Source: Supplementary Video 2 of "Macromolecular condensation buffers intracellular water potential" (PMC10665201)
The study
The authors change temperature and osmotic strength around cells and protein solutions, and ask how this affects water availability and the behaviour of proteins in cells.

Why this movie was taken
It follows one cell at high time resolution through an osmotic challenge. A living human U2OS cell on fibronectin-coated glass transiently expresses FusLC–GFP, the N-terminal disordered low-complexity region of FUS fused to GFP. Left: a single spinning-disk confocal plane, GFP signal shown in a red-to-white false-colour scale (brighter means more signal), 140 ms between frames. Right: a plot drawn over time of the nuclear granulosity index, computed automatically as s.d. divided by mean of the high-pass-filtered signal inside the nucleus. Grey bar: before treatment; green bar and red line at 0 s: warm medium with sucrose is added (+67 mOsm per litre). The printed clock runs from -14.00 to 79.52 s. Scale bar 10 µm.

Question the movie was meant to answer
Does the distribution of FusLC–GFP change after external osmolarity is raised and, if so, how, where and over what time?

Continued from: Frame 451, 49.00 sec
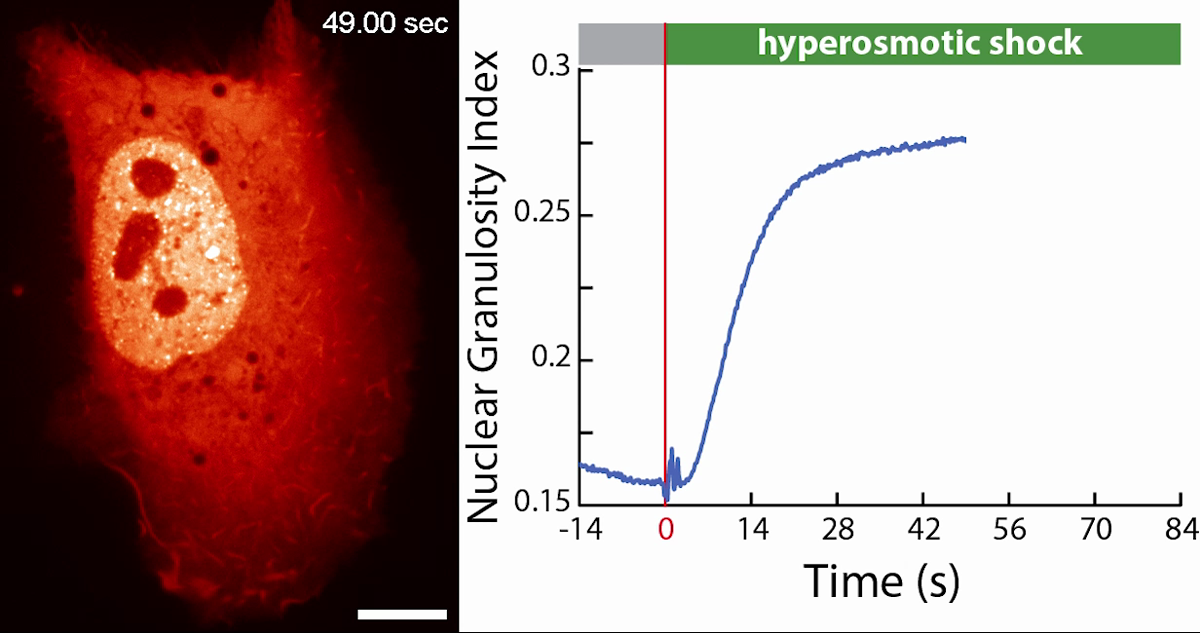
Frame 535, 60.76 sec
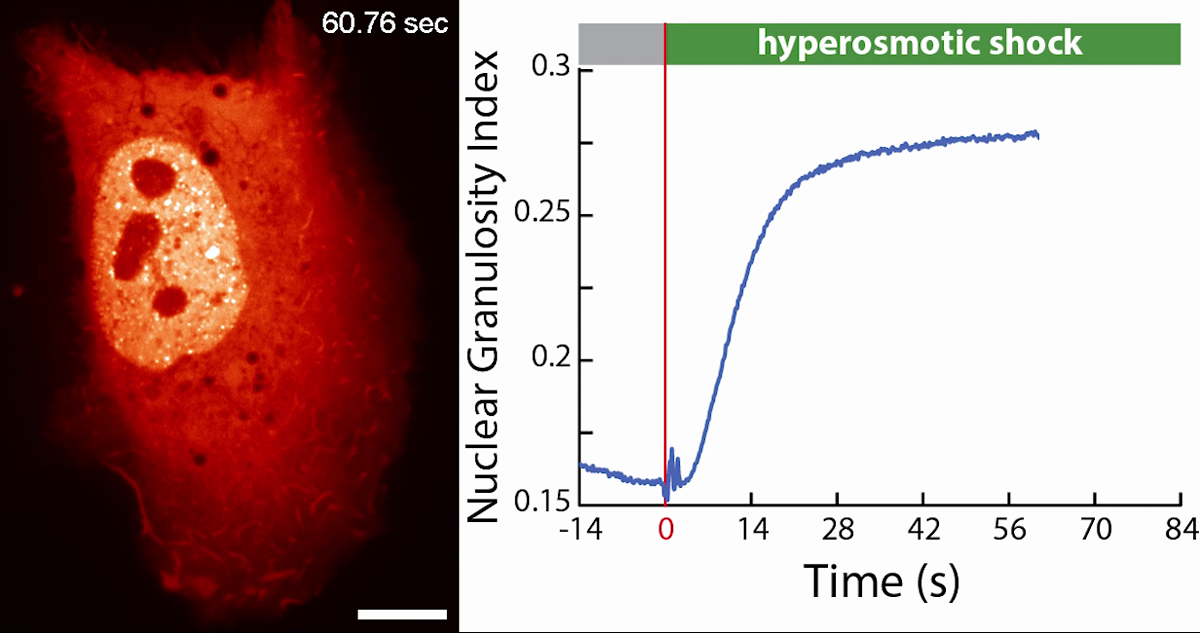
FusLC is close to a steady partition in the nucleus: granulosity gains only about 0.002, from 0.276 to 0.278, barely above its flicker. Individual foci between the nucleoli and along their borders remain in place, without clear fusion, loss or a new wave of assembly, and the old focus does not grow. The foci gain only about 5% more contrast, part of which could come from the display as the signal bleaches.

With the sucrose still present, this near-plateau suggests that the extent of condensation is set by the cell's new water content. Slow coarsening or arrested, gel-like foci could look the same over 12 s.

The nucleoplasm also holds small FusLC-poor spots that persist alongside the foci. They may be compact chromatin or other nuclear bodies that exclude the protein; in other work a stronger hyperosmotic sucrose stress compacts chromatin, also in U2OS cells (PMC6973338). With the nucleoli, they contribute to the index, so it does not measure condensate mass alone.

The cell edge shifts slightly at a thin fold near the end farther from the nucleus, but the cell and nucleus show no visible reswelling.

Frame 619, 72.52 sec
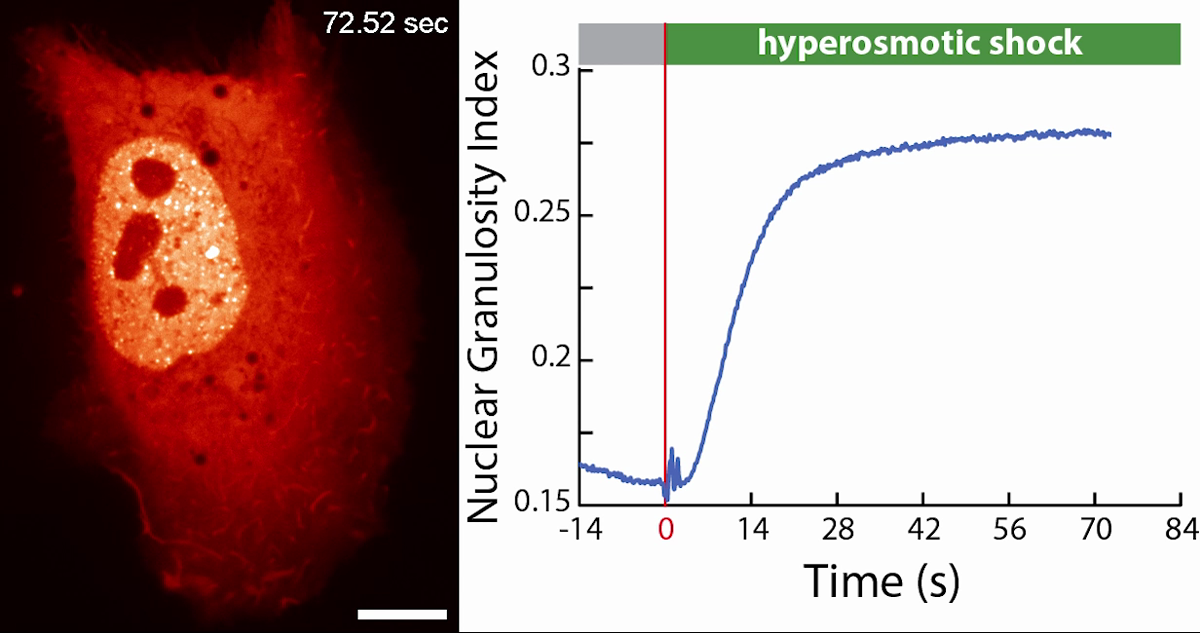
FusLC is near a steady partition between nuclear condensates and the dispersed pool. Granulosity stays at about 0.278, with no net gain beyond its flicker, and most foci persist between the nucleoli and along their borders without clear fusion, loss or new assembly. The foci still gain a few per cent in contrast against the nucleoplasm, which may be slow recruitment, slow ripening or a display effect as the signal bleaches. The flat index alone would miss so small a change, and it cannot separate balanced exchange from gel-like arrest.

Taken as a whole, the index was halfway through its rise by about 11–12 s and roughly 90% through by 25 s. The contrast of the foci lagged behind, reaching half of its final gain at about 17–22 s. Either pace is plausible for water efflux and local protein diffusion, and too fast to need new FusLC synthesis.

The nucleus and FusLC-poor nucleoli keep their outlines, so there is no visible reswelling, and the cytoplasm still lacks a comparable population of foci. The thin margin at the end of the cell farther from the nucleus continues to remodel slightly, with a fold becoming more distinct, perhaps through local retraction or ruffling.

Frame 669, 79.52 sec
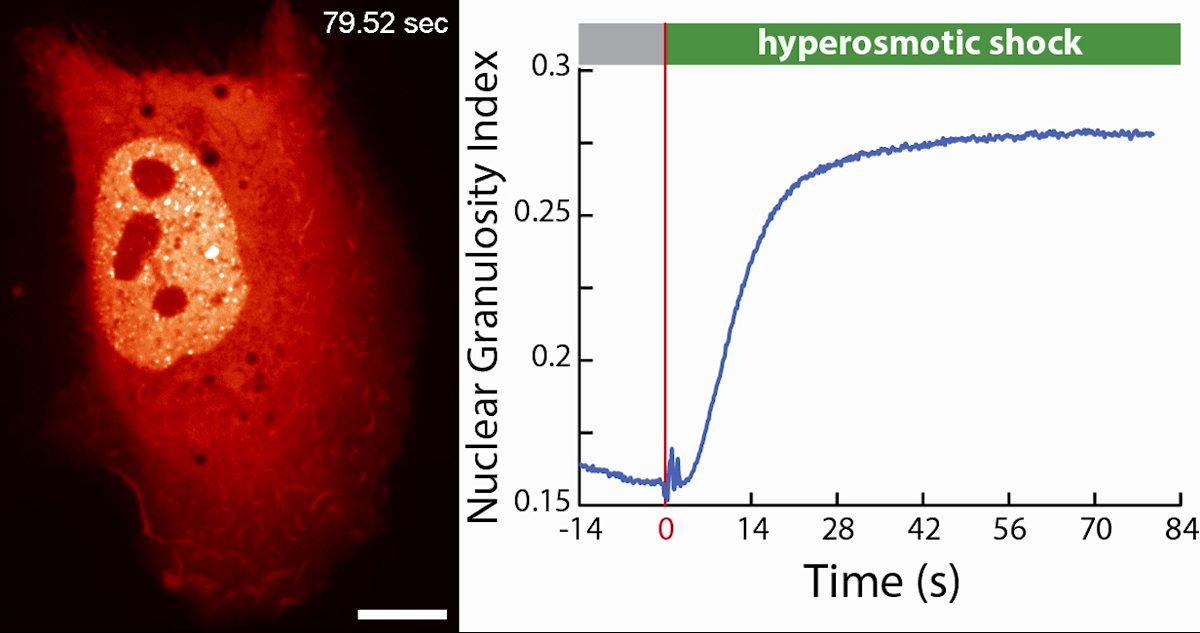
FusLC has not visibly redistributed over these last 7 s: granulosity stays near 0.278 within its flicker, and the same foci sit between the nucleoli and along their borders, with no clear fusion, loss or new assembly. The condensed state is thus holding while the sucrose remains, and neither cell nor nucleus shows reswelling that would rehydrate and redisperse the protein.

Over the whole movie, part of the nuclear FusLC gathered into many small condensates within tens of seconds of a modest osmotic rise, while much stayed dispersed. The cytoplasm formed only sparser specks, many of which faded, and nuclear enrichment rose from about 1.5-fold to 2.4-fold. Water loss, through crowding and reduced hydration of the chains, is the likely driver, but this movie cannot separate those two effects. It includes neither a sucrose-free addition nor a return to normal medium, so it does not rule out a response to the addition itself or show whether the foci can dissolve again.

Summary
FusLC is a disordered chain whose weak self-contacts compete with its contacts to water, so raising osmolarity can tip it from dispersed to condensed. Before sucrose (-14 to 0 s), this cell kept FusLC dispersed in nucleoplasm and cytoplasm, apart from one bright nuclear focus; granulosity drifted from 0.164 to about 0.158. Jumps in the first 2–3 s accompanied focal excursions and are not a FusLC response. After a lag of about 4 s, granulosity climbed steadily, and by 13.72 s fine specks filled the nucleoplasm. The index was halfway through its rise by 11–12 s and about 90% through by 25 s, then levelled at 0.278 by about 60 s. The foci lagged behind it: their number had nearly settled by 25 s, but their contrast against the nucleoplasm had made only about 60–70% of its final gain and kept rising slowly. Nuclear enrichment also grew, from about 1.5-fold to 2.4-fold. Discrete foci persisted largely in place to 79.52 s beside a bright dispersed pool. Water efflux, which crowds and dehydrates the chains, is the probable driver; the sustained foci suggest the cell had not regained its water. The plateau could be balanced exchange or arrest.

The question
Yes: after sucrose addition, FusLC–GFP moved from a mostly even nucleoplasmic distribution into many small foci. The cytoplasm formed only sparser round specks from about 5–6 s, the brightest of which faded after about 20 s. The response began at about 4 s and was obvious by 13.72 s; the index was nearly complete by 25–30 s, the growth of individual foci only later. Frames at -14.00, 13.72, 49.00 and 79.52 s show it; 1.40 s shows the focal artefact. The movie answers whether, where and when clearly for this cell, but how only partly. The index also registers nucleoli and other FusLC-poor spots, and nucleoli probably supply about half of its signal. There is no sucrose-free addition, volume measurement, washout or GFP-only control, so cause, mechanism and reversibility remain open here. In the study's Supplementary Video 1, in SH-SY5Y cells, foci formed on cooling disappear when the medium is diluted and return with normal osmolarity.

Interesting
1. The new foci stay small and in place, growing brighter rather than more numerous after about 25 s. The old focus enlarges until about 25 s and then stops, without draining the dispersed pool. Chromatin may confine the foci, or they may be gel-like. The observation is fairly sure; the cause is not. Photobleaching recovery, foci tracking beside labelled chromatin, and chromatin decompaction would help separate these.

2. Nucleoli become sharper, more strongly FusLC-poor bodies: their signal falls by about a quarter by 25 s while the nucleoplasm brightens by about a third, which brighter display alone cannot produce. FusLC may be concentrating around a dense compartment that excludes it, or leaving the nucleoli, or the plane may cut them closer to their middle. Z-stacks with a nucleolar marker and GFP alone, measuring absolute intensities, would test this.

3. The cytoplasm dims while the nucleus holds its signal, and short, curved bright threads become conspicuous over the peripheral cytoplasm after the shock (25.48, 49.00 and 79.52 s). The cytoplasm may be thinning, with membrane folds left as volume falls while surface area does not, which would be indirect evidence of water loss. FusLC entering the nucleus is an alternative for the dimming. Confidence is low, because a shifted plane could reveal existing protrusions. A membrane dye, volumetric imaging and an isosmotic addition would decide.

